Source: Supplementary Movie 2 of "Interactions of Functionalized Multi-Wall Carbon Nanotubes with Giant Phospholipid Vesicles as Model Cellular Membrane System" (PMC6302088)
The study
The authors mix giant unilamellar vesicles (GUVs; cell-free, single-bilayer lipid vesicles made from egg phosphatidylcholine) with multi-walled carbon nanotubes that are oxidized, pristine or carry 8-carbon alkyl chains. They use microscopy and electric-field deformation to test how nanotube surface chemistry affects the interaction with a model membrane.

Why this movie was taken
It is one of two movies of the vesicle surface, most likely from the alkyl-functionalized nanotube condition (inferred from the caption wording; the file does not state it). The nanotube concentration is not given. It appears to be phase contrast, single panel, with no fluorescent colour channels; grey levels reflect optical differences. GUVs contain sucrose solution and sit in glucose medium, which gives them contrast against the surroundings. The large ring is a GUV. No electric field is mentioned for this movie. Scale bar 25 µm; frame interval and total duration are not stated.

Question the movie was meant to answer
In a vesicle exposed to these nanotubes, what is seen at the vesicle surface, and does it or the vesicle change over time?

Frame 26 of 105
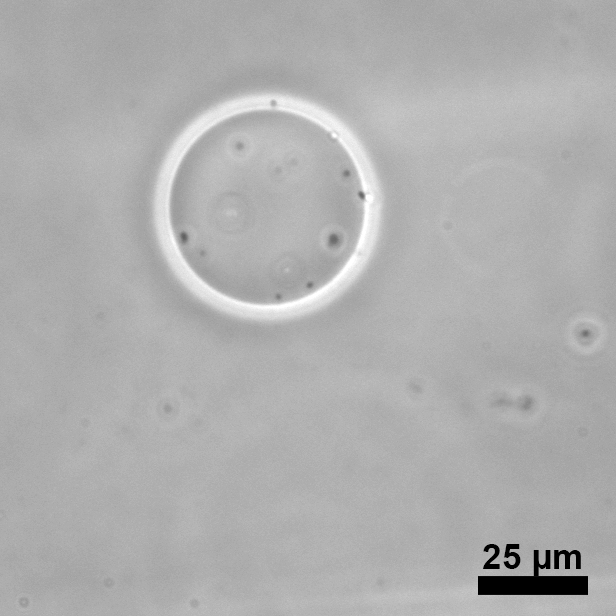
The system is a giant vesicle about 48 µm across, made of one egg phosphatidylcholine bilayer around sucrose solution, with no cytoskeleton, proteins or metabolism. The bilayer is fluid, so anything anchored in it can drift sideways, but it stretches only slightly before it ruptures and is nearly impermeable to sugars. The experiment asks whether multi-walled nanotubes, here alkyl-functionalized and at 2 µg/mL according to the movie's title card, stick to this membrane, insert or disrupt it. Octyl chains could favour the lipid core, while also driving the tubes to clump in water.

At this point the membrane is intact and has no visible folds or buds: its outline is smooth and circular, and the strong phase contrast against the glucose medium shows that most of the sucrose is still inside, so no large lasting pore has drained it. About a dozen particles, up to roughly 3 µm, lie along the rim or within its outline, several close to the membrane, and only a few similar ones lie in the medium nearby. They are probably nanotube aggregates, since single tubes are too thin to resolve, although some could be lipid clumps or small vesicles. In this projection, particles within the outline could sit on the upper or lower membrane, in the lumen or on the glass beneath; whether they move with the surface will help decide.

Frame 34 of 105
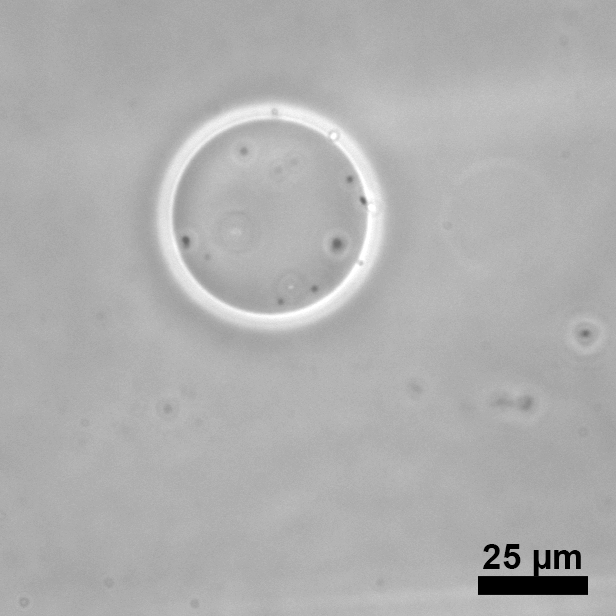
The vesicle is probably rolling across the chamber floor and carrying much of its particle load with its surface. Its centre shifts about 2 µm while nearby particles lying on the glass stay put, ruling out stage drift. Several rim particles travel about as far as the vesicle or somewhat less, the two faint, defocused bodies within its outline go nearly twice as far, and the sharper dark ones roughly half as far. A rolling sphere predicts this pattern: its base is nearly still, its equator keeps pace and its top moves twice as fast.

The push probably comes from flowing medium. A large, strongly defocused body, probably another vesicle higher up, travels about 20 µm in nearly the same direction over this interval, close to ten times as far as the vesicle. Flow that speeds up with height above the floor would do this and would also turn a sphere resting on the glass, where its dense sucrose holds it.

The moving particles therefore probably ride on the upper, lower and equatorial membrane, although a lumen turning with the shell could carry enclosed ones too. The bright body at the upper rim stays still as the rim passes, so it is probably not bound. Two faint ones inside the outline also stay still, either near the contact point or on the glass. The bilayer stays round, with unchanged size and contrast.

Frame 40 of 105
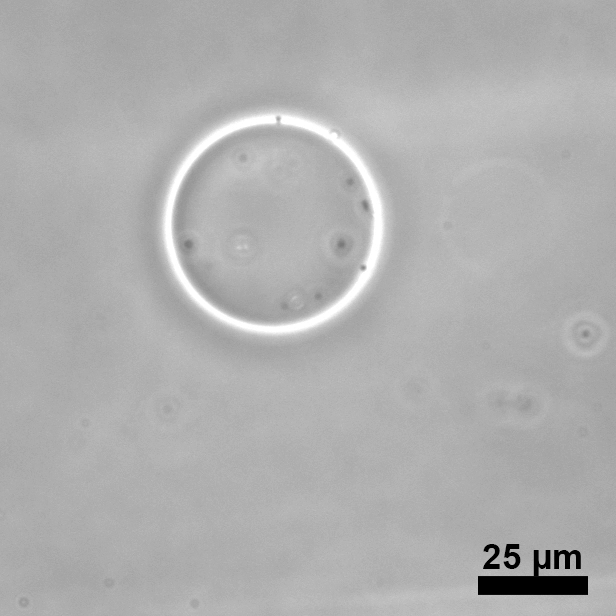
The vesicle keeps rolling, moving its centre another 2 µm or so in roughly the same direction while particles on the glass hold their positions. The particle at the trailing rim keeps pace, the two defocused bodies on the upper side outrun the vesicle, one by about 1.7 times, and most dark particles lag. The large defocused body in the medium again races ahead, some 17 µm, which fits flow that is faster higher up.

The focal plane then rises abruptly to about the equator, giving an independent check on depth. The two fast bodies sharpen, so they lie above it; the slow dark ones blur, so they lie below; and two rim particles become crisp where the membrane is sharpest. This fits rolling and suggests a load spread over the shell, probably attached, though a co-rotating lumen is still possible. The stationary faint pair blurs like the floor-level debris, suggesting both lie at or near the glass.

The thinner, brighter rim reflects refocusing rather than a membrane change. The bilayer remains round, with no visible bud or rupture.

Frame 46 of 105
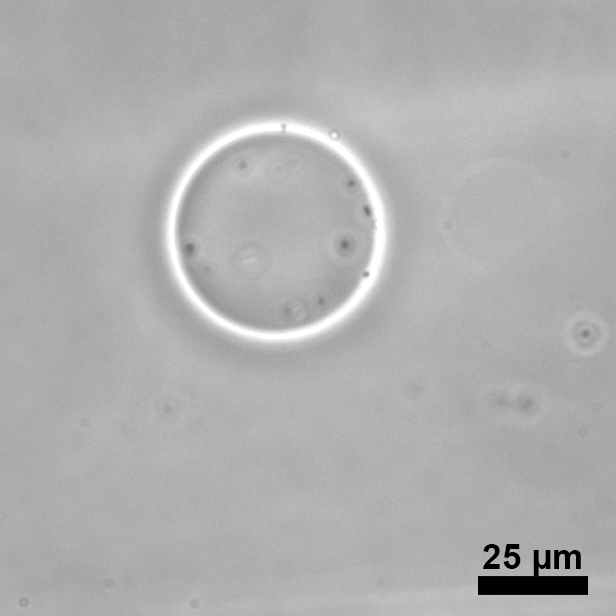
The vesicle keeps rolling, its centre moving nearly 2 µm in about the same direction with no change in diameter, roundness or strong contrast. The particles now give a stricter test of where they sit. The fast body nearest the vesicle's centre travels about twice as far as the vesicle, as expected near the top of a rolling sphere. The other, nearer the leading rim and so probably lower on the upper shell, goes roughly 1.3 times as far. Dark particles on the lower half mostly lag, the two slowest moving about a quarter of the vesicle's distance.

Most speeds roughly match heights on the shell itself, so most of the load probably sits on or just beneath the membrane. One dark particle toward the trailing side is an exception: it goes about 0.8 times as far, where a fixed spot on the lower shell there should manage about a third, so it may be sliding in the fluid bilayer or sit inside the lumen.

The bar-shaped fast body also turns by about 10–15°, from nearly level to oblique, more than this short roll should cause, so it probably swivels in the membrane or on a loose attachment. The bright body at the upper rim again stays behind as the membrane moves off it, which supports its being unbound. A slight refocus sharpens the dark particles, with no visible bud or rupture.

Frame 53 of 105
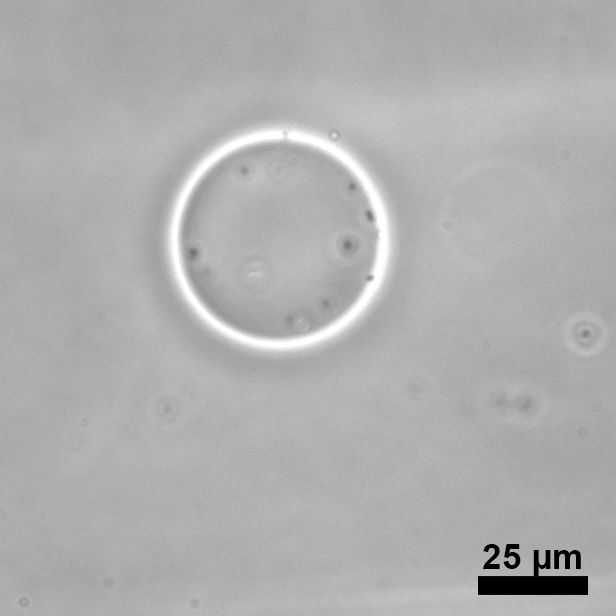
The intact vesicle carries on rolling, moving its centre about 2 µm. The bar-shaped particle high on its upper shell advances about 1.7 times as far as the vesicle, where perfect rolling would give 1.9, which would allow a little slip over a thin film of fluid between bilayer and floor. The large dark particle low on the shell argues against it: it goes only about 0.15 times as far, less than the nearly 0.3 expected, whereas slip would make it go farther. Small wanderings of single particles could account for both.

The bar also swings, first a little farther from level and then about 20° back to nearly level, more than the few degrees of rolling would readily explain. Turning both ways looks like random swivelling, within the fluid bilayer or on a loose attachment, though tilt and focus could contribute.

The bright body at the upper rim now sits clear outside the membrane, strengthening the view that it is unbound. Most other particles keep their arrangement, and the vesicle's size, roundness and sucrose contrast show no lasting damage.

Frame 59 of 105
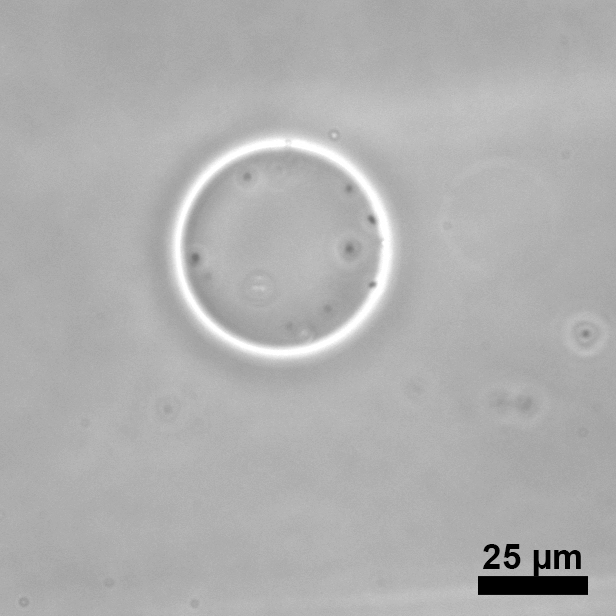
The vesicle is still rolling, its centre moving another 2 µm or so. The bar on the upper shell advances about 1.7 times as far and the large dark particle low on the shell slightly under half as far. Over this interval the two agree with a shell turning at roughly 70–75% of the perfect rolling rate, as if a thin fluid film let the bilayer slide on the glass. The same large particle showed the opposite deviation just before, so any slip is brief or within the particles' own wandering.

One small dark particle breaks the pattern: while its neighbours move with the vesicle, it shifts sideways by about 0.8 µm and falls behind, ending about 1 µm farther from the nearest dark rim particle. Rolling alone does not explain this. It may be sliding in the fluid bilayer, or be only loosely held beside it.

The particle on the trailing rim keeps pace but steadily loses its dark contrast while the focus holds, as expected if the rising rear of the shell is lifting it toward or past the focal plane. The bar stays nearly level. The bilayer keeps its size, roundness and sucrose contrast, with no sign of damage.

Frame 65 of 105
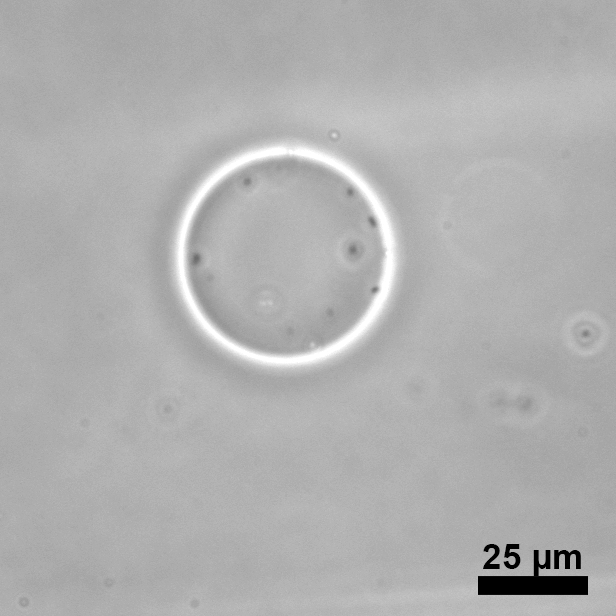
The vesicle keeps rolling with its bilayer intact. Its centre moves another 2 µm, and the bar on the upper shell advances about 1.9 times as far, as expected without slip at its height. Any slip is therefore small or variable, and hard to separate from measurement error and the particles' own wandering.

The other bright particle on the upper shell gains more than 1 µm on the leading rim and sharpens from a blur to a point. Debris on the glass keeps its sharpness, so the focus has not moved; the particle is probably being carried over the front of the sphere and down toward the in-focus equator.

The load is not perfectly fixed to the shell. Two dark particles near the sides of the lower shell advance only about a quarter as far as the vesicle or less, where their positions predict over half, while others at similar depth move closer to expectation. The laggards may be sliding in the fluid membrane, or be loosely held beside it. Vesicle size, roundness and sucrose contrast are unchanged.

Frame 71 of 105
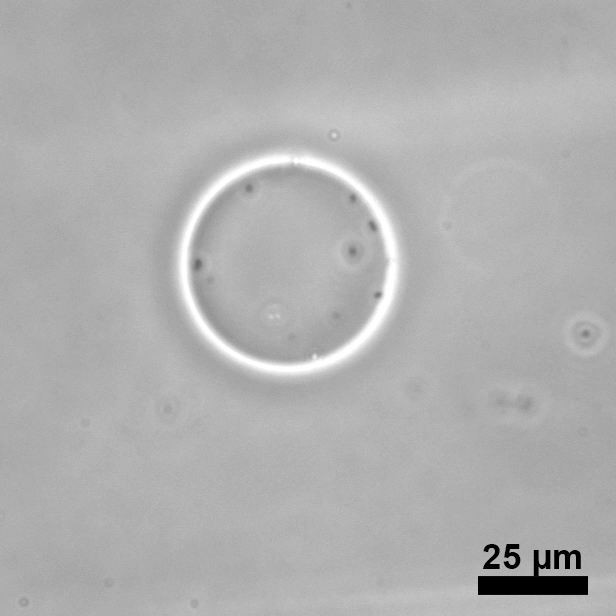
The rolling vesicle is still carrying one bright particle over its front toward the equator. It gains another 0.7 µm on the leading rim, advancing about 1.3 times as far as the vesicle's centre, and becomes a sharp point, so it is now just above the equator. The bar-shaped particle, higher up, goes about 1.7 times as far, while the large dark one low on the shell barely moves, as expected near the contact region. The bar's small shortfall leaves room for a little slip.

The dark particles near the sides now advance roughly 0.5 to 0.8 times as far, close to prediction, so their earlier lag was probably temporary or measurement error rather than sustained sliding. One small particle toward the leading part of the lower shell does shift steadily sideways by about 1 µm, so it may be mobile in the fluid bilayer or only loosely held. The bilayer keeps its size, roundness and sucrose contrast, showing no sign that this load disrupts it.

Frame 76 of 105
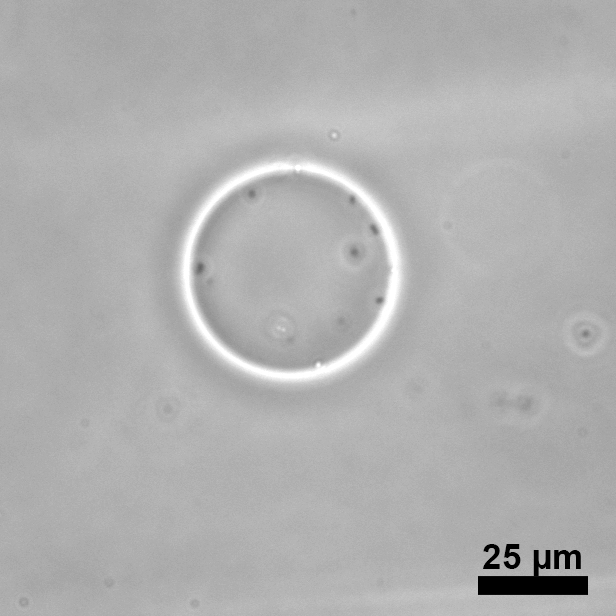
The vesicle keeps rolling, and the intact bilayer again carries its upper load forward without clear slip. Its centre moves about 1.7 µm, while the bar goes 1.9 times as far, close to the 1.8 expected at its height; the large dark particle low on the shell goes about a fifth as far, also as expected. The bright particle near the leading rim gains only about 0.3 µm on that rim, so it is closing slowly on the equator. At the trailing rim, the particle that had faded from dark now begins to look bright. In this movie particles above the focal plane look bright and those below it dark, so the rising rear has probably lifted it through focus.

The bar also tilts by about 25° from nearly level to oblique, more than this few degrees of rolling should cause. It is probably swivelling in the fluid bilayer or on a loose attachment. The small mobile particle on the leading lower shell drifts sideways again, now covering about the vesicle's full distance, so it is not rigidly held there and may not be attached. The vesicle's size, roundness and sucrose contrast persist.

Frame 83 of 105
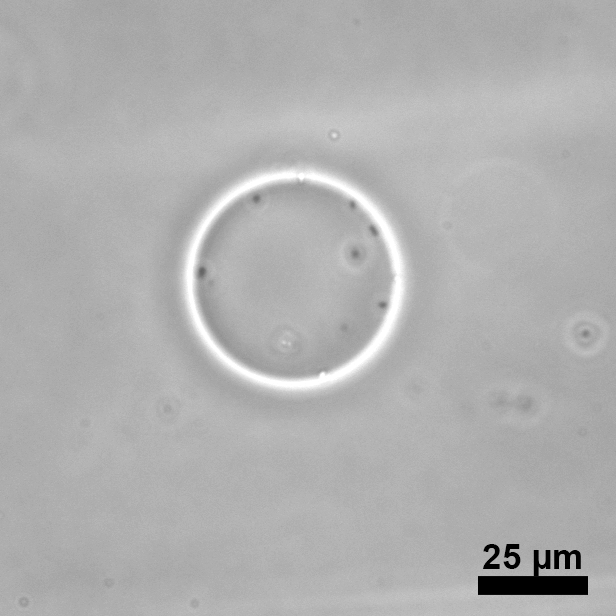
The intact vesicle keeps rolling, its centre moving a little over 2 µm, with its shell descending at the front and rising at the rear. At the leading edge, the bright particle now overlaps the rim's inner edge and moves almost exactly with the vesicle, so it has about reached the equator. On the trailing side, a dark particle closes slightly on the rim and sharpens, as expected for one lifted from below toward the equator, and the particle already on the trailing rim keeps its new bright contrast.

The bar goes about 1.6 times as far as the vesicle, against 1.8 predicted, again allowing slight slip; it looks like two adjoining points, so it may be a pair of particles. In projection it catches up with a faint dark particle on the lower shell and draws level with it, the dark one remaining visible as a notch in the bar's blurred halo. The two pass on opposite sides of the sphere, just as a rolling shell should show: the top overtaking the bottom.

The small mobile particle now goes about 0.8 times as far, too fast for a fixed spot low on the shell; it may be in the lumen. Another defocused body enters the field and moves the same way much faster, as expected in flowing medium. Vesicle size, roundness and sucrose contrast are unchanged.

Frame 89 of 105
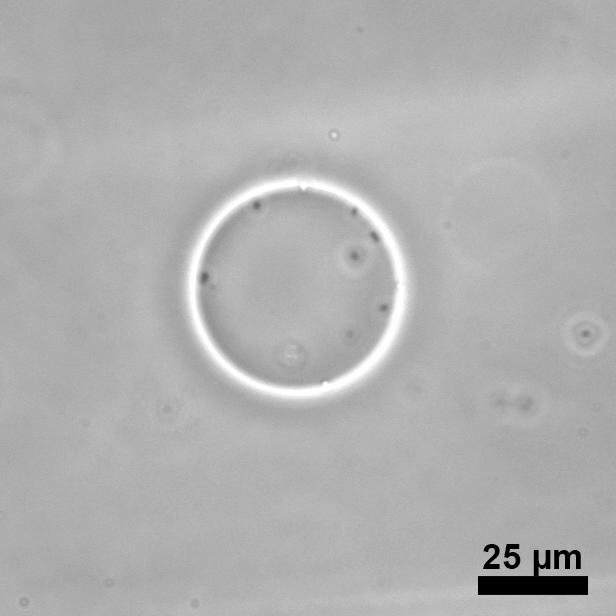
The vesicle keeps rolling at about the same pace, its centre moving another 2 µm with the bilayer intact, so its shell is still descending at the front and rising at the rear. The bright particle at the leading rim moves nearly with the vesicle, fitting its arrival close to the equator, while the one on the trailing rim keeps brightening as it is lifted. A dark particle on the trailing side gains slightly less ground than the centre, so the rim closes on it a little as it too is carried upward.

The bar, or particle pair, goes about 1.6 times as far against nearly 1.8 predicted, allowing modest slip, while the large dark particle low on the shell moves only about a fifth as far, as expected. The faint dark particle being overtaken is still just visible at the bar's side and now drops toward its rear. The small mobile particle again keeps pace while moving sideways by roughly 0.7 µm, supporting loose attachment or a position in the lumen.

Behind the vesicle, the faint pair that had stayed still beneath it begins to emerge outside the rim at its original position, so those two lie on the glass and are not part of the load. Size, roundness and sucrose contrast persist.

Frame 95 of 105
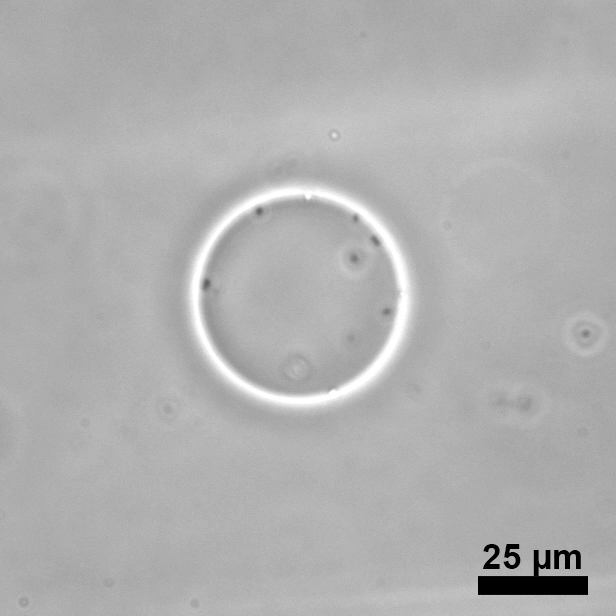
The intact vesicle rolls on at about the same pace, its centre moving 2 µm, and its load follows the descending front and rising rear. The bar, or pair, advances about 1.6 times as far as the vesicle and nears the leading rim, while the dark particle on the trailing lower shell drops closer to the rear rim as its membrane is lifted. The large dark particle near the base moves only about a quarter as far. The faint pair left on the glass is now clear behind the vesicle.

The particle at the leading equator loses its brightness and gains a dark edge, the reverse of what happened at the trailing rim, so it is probably being carried down through the focal plane. It also shifts about 1 µm along the rim. Rolling in this direction should carry it down, not sideways, and the other rim particles show no shared spin, so it is probably sliding in the fluid bilayer or loosely held.

The bar's two points merge into one while other particles stay similarly sharp, perhaps because it is turning, although its own focus and the blur of the dark particle it is overtaking may contribute. The small particle on the leading lower shell slows to about half the vesicle's distance and fades, compatible with being carried downward, which weakens the suggestion that it is in the lumen. Size, roundness and sucrose contrast persist.

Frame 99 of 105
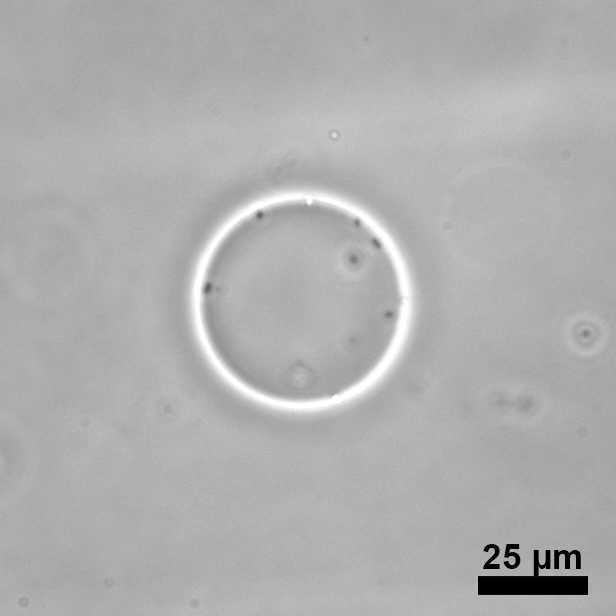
The vesicle keeps rolling on the glass, its centre moving about 1.2 µm over this shorter interval with the bilayer intact. The bar, or particle pair, advances about 1.6 times as far, close to the 1.7 expected at its height without slip, while the large dark particle low on the shell hardly moves.

A small dark particle beside the larger one at the rim swings past it, ending roughly 0.4 µm back against the vesicle's motion and 0.6 µm to the side. Rolling should never carry a fixed spot backwards, so it is probably diffusing in the fluid bilayer, swivelling about its neighbour or only loosely held. The particle at the leading equator now keeps its place on the rim, so its earlier sideways sliding has not continued, and it goes on losing brightness as the front descends.

A faint dark spot comes clear just behind the bar. It is probably the lower-shell particle the bar has been overtaking, since it was seen in turn ahead of the bar, beside it and at its rear flank. Vesicle size, roundness and sucrose contrast still show no damage from this load.

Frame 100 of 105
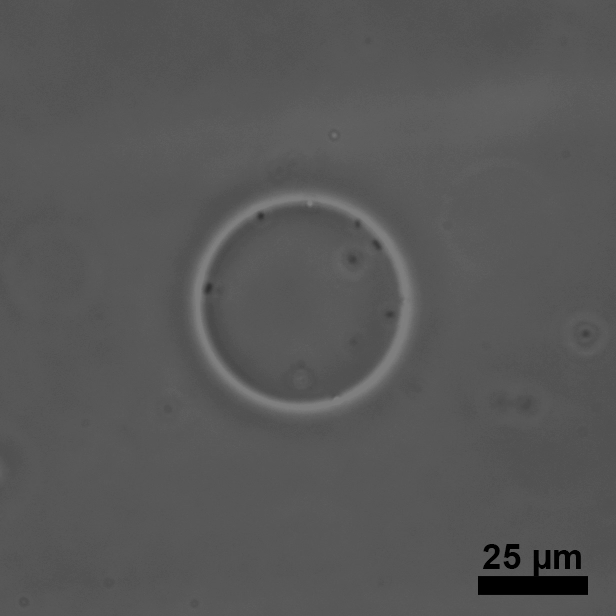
The vesicle takes one more small step at its usual pace. Its centre advances about 0.4 µm, the same as between earlier successive images, so rolling has neither stopped nor sped up, although one step is too short to test slip or sideways movement. The large dark particle near the base stays essentially in place, and the particles at the rim keep their spacing.

The whole field darkens by about half, the medium and vesicle together, so this is an illumination change or video fade. Escaping sucrose would instead weaken the vesicle's contrast against the medium, yet the rim stays proportionately bright and the outline keeps its size and roundness. The bilayer therefore shows no sign of rupture or lasting leakage while carrying these probable nanotube aggregates. The faint dark particle behind the bar persists.

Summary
The giant vesicle is a fluid phosphatidylcholine bilayer enclosing dense sucrose, with no cytoskeleton or metabolism, so its movement comes from outside forces. The title card gives alkyl-functionalized nanotubes at 2 µg/mL. The movie shows no clock and about every fifth frame repeats the one before, so frame numbers are only rough times. From frame 26 to 100 the vesicle, about 48 µm across, travels about 23 µm past stationary debris at a steady 0.4 µm or so per new image. Its upper load moves fastest, its equatorial load roughly keeps pace and its lower load lags, so it is probably rolling on the chamber floor. The bar-shaped particle covers about 1.7 times the vesicle's distance and turns through roughly 50°, and the large dark particle near the base through nearly 60°; slip-free rolling predicts nearly 60°, so any slip is small and unproven.

The front descends and the rear rises. One bright particle moves from the upper shell to the leading equator by about frames 76–89 and then loses its brightness, while a trailing-rim particle goes from dark to bright, mostly between frames 46 and 89, as if lifted through the fixed focal plane. The bar overtakes a dark particle on the lower shell (frames 76–99). Some particles also shift or turn independently. The bilayer stays round, constant in size and strongly contrasted. At frame 100 the field darkens as the video fades to black.

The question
The movie answers the question partly. The vesicle carries about ten particles, probably nanotube aggregates, spread over its upper, lower and equatorial surface. Most move at speeds that roughly match heights on the shell (frames 34–99), so most probably sit on or close to the membrane; one on the trailing side and one on the leading side move too fast for this for much of the movie. A bright body and a faint pair first seen within or on the outline are left behind, so they are not bound. Most of the load keeps its arrangement, but a few particles shift position (frames 59, 71–76, 95 and 99). No new binding, budding, rupture, shrinkage or lasting contrast loss is visible between frames 26 and 100.

The movie cannot show whether tubes insert into the bilayer, which face they occupy, or whether the particles are nanotubes at all. Single tubes, brief pores and slow leakage would escape detection. The paper's other movie has the same nanotubes at the same concentration, and its vesicle also drifts with particles aboard at constant size, so it is a repeat rather than a control. Without a nanotube-free vesicle, the effect of alkyl chains remains untested.

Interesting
The bar swivels back and forth by 20–25° (frames 46–53 and 71–76) and other particles slide (frames 59, 95 and 99). They may be diffusing in the fluid bilayer or be loosely tethered. Independent movement is moderately certain, its cause is not. Tracking labelled tubes on fluid and gel-phase vesicles would help, since gel lipid should suppress diffusion within the membrane.

Flow probably drives the rolling. Large defocused bodies in the medium cross the field in nearly the same direction some seven to ten times faster than the vesicle (frames 26–41 and 94–99), as expected if the medium moves faster higher above the floor. Rolling is fairly certain and flow likely, though a tilted chamber could add to it. Tracer beads, a levelled chamber and controlled flow would separate them.

A faint, stationary ring lies beside the rolling vesicle throughout. It could be an adhered vesicle that has lost its sucrose, hinting that some vesicles leak, but a defocused vesicle or optical artefact is also possible. Confidence is low. Focusing through it, adding a membrane dye and counting such rings with and without nanotubes would test this.

